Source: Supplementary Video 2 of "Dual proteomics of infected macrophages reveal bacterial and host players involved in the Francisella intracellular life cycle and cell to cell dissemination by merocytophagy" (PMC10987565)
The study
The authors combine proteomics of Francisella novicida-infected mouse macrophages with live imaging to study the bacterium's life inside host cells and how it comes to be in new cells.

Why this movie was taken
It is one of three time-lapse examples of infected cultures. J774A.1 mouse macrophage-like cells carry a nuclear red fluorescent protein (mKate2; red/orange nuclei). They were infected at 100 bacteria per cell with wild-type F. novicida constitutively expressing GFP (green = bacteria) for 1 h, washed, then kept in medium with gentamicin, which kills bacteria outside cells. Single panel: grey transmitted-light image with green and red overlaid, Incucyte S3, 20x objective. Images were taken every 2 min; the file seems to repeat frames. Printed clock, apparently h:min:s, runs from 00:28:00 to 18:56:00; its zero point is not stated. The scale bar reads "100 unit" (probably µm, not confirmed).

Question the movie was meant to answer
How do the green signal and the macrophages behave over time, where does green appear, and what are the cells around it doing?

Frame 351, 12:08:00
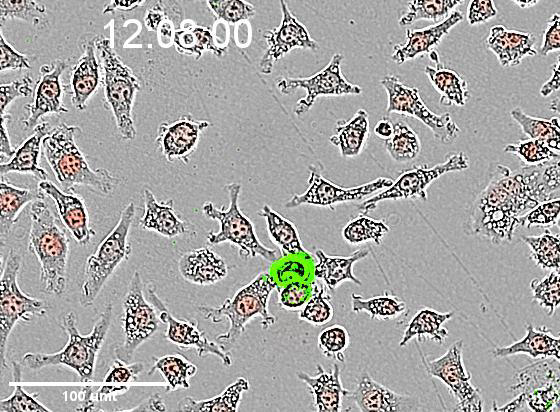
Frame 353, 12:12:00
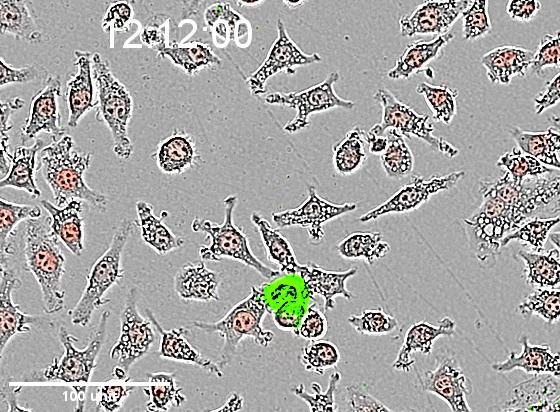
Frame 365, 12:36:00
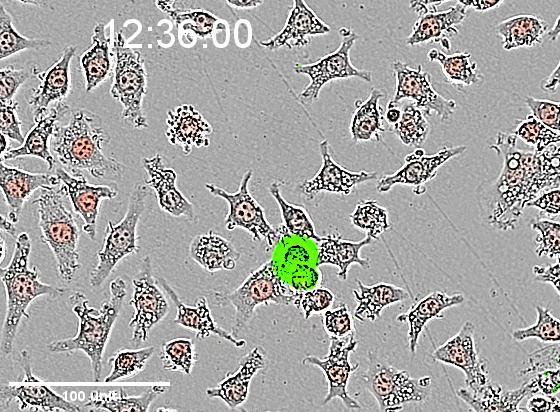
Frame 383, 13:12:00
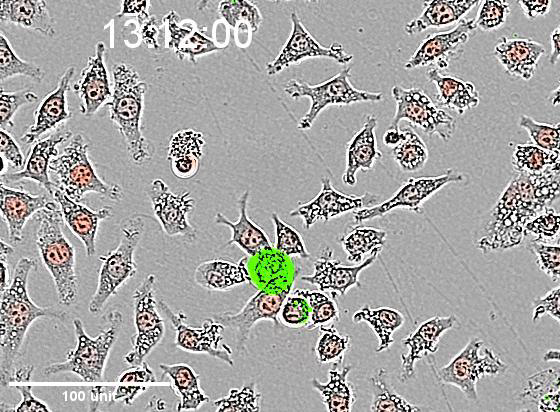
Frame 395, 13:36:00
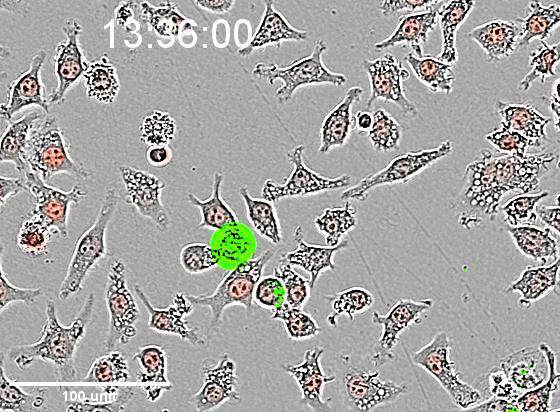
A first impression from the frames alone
A macrophage acquires bacteria from a host that has not visibly ruptured. Seen: a neighbour in contact since about 06:00 was still dark when clear of the host near 11:14. After the host lay over it, it kept a granular GFP patch on the flank away from the host. The patch stays with this cell through 14:16, after the bodies separate. The host remains a compact ball, with no burst or specks on the dish. Known: macrophages can acquire Francisella by trogocytosis. Inference: a piece of a still-contained host was bitten off or engulfed, which would move bacteria without exposing them to gentamicin. Membranes are not resolved, so firmly adhering debris remains possible.

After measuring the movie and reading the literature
Macrophage picks up bacteria from an unburst neighbour
In one event, a macrophage that had been pressed against a bacteria-filled neighbour for hours without showing any bacteria came away with its own lasting clump while the neighbour was still an unburst ball, which is the contact transfer the source paper already reports and marks in its Figure 4B.

First the limits: no dye, membrane label or surface stain exists here, so host integrity, the inside position of the bacteria and the bite itself are untested. What follows is one recipient in one cluster.

A macrophage packed with green Francisella sits as a round ball among touching neighbours. One neighbour was already against it by frames 236-265 and was several times hidden under its glow, yet looked dark when it came clear. In 8 of 8 sampled frames from 290 to 333 (10:06-11:32) a disc over its nucleus held no pixels above threshold. The host then lay over it. By frame 350 (12:06) it carried a granular green patch, positive in 12 of 14 later samples; the search missed the cell in the other two, where it is green by eye. The patch stayed as the bodies moved apart. Near 13:00 this was 1 of about 7 touching cells with a clear patch, though faint dots lay over a spread neighbour earlier. The first reader's observation stands.

The host did not visibly burst. Loose specks averaged at most 0.15 per frame in frames 321-420, against 16 after the plain burst in Movie 1. When the patch appeared the host still had a nucleus-like outline; about 32 min later it gave way to speckle. This could be early death, or focus or height, since a ring partly returned later. Transfer came first, but a failing host is not excluded.

The patch moved with the recipient beside its nucleus, stayed near 100 px for hours, then reached about 250 px while clear of the host, before the recipient broke down around a green mass. I infer bacteria inside the cell; flattening could explain part of the growth.

By eye, one similar event occurs in each other movie: before the burst in Movie 1 and from an intact, elongated host in Movie 3.

The finding is not new. Figure 4B of the source paper is a still of this very event, with an arrowhead on this recipient. The paper names it cellular clustering and shows that actin inhibitors reduce transfer in gentamicin. Steele and colleagues showed contact transfer live in 2016 and in 2019 defined merocytophagy as eating part of a living infected cell.

What is left, as far as I read, is timing in one cell: acquisition before the host's change of texture, a flat then growing load, and recipient breakdown. The observation is confirmed, the mechanism is plausible but unresolved, and the result belongs to the source paper.

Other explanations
1. Host already dying or leaky when nibbled, i.e. partial efferocytosis (about 35% for host state; overlaps with the explanation above, which does not require a healthy host). For: rounded, packed, larger host; texture change 32 min later; neighbours carve it up by frames 503-512. Against: nucleus-like outline to frame 365; a ring partly returns around 420-490, so the texture change may be focus or height.
2. Adhering debris or bacteria on the surface (about 12%). For: 20x overlay, patch at the cell edge, area flat for hours. Against: stable carriage, later growth, breakdown of the cell around it.
3. Earlier hidden infection crossing threshold (about 8%). For: thresholded display, infection at 100 bacteria per cell. Against: 0 px to frame 333, a large patch by frame 350, then flat for hours.
4. Glow or overlap artefact (under 2%). Earlier full overlap left nothing; the patch persists with a clear gap.
5. Uptake of free bacteria (about 3%). Few specks (0-0.15 per frame) and no burst.

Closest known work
Nearest: PMC10987565 (source, opened): same event, same cell, same interpretation.
PMC4786427 (Steele 2016 eLife, opened by keyword): live imaging of GFP Francisella moving between J774 macrophages on contact, linked to trogocytosis, donor and recipient viable, gentamicin co-culture; differs in that donors are typically motile, not rounded and packed.
PMC6499538 (Steele 2019 eLife, opened by keyword): defines merocytophagy, phagocytosis of a portion of a living infected cell, bacteria in a double-membrane compartment.
PMC12043706 (Front Immunol 2025, opened by keyword): integrin and Syk dependence of merocytophagy.
PMC4786409 (Insight on Steele 2016) and PMC3019512 (dying M. marinum-infected macrophages eaten, spreading infection): abstracts only.
Left as new: only the order and timing in this one cell, unlabelled for viability.

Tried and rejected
Glow of the tall host over a neighbour: rejected, because earlier total overlap left no patch and the patch persists with a gap. Repeated or spliced frames: none found, only blank frame 405. Free-speck uptake: few specks, with the Movie 1 burst as positive control. Host swelling: not relied on, because host and recipient merge in the mask over about frames 326-368 and the area later falls. Patch area: dips to near 0 px (e.g. frames 397-403, 421) reflect the fixed search window, so medians were used. Recipient disc: the automatic search missed the recipient at frames 390 and 495. Exact frame of transfer: not found, as the recipient is under the host's green over about frames 338-347.

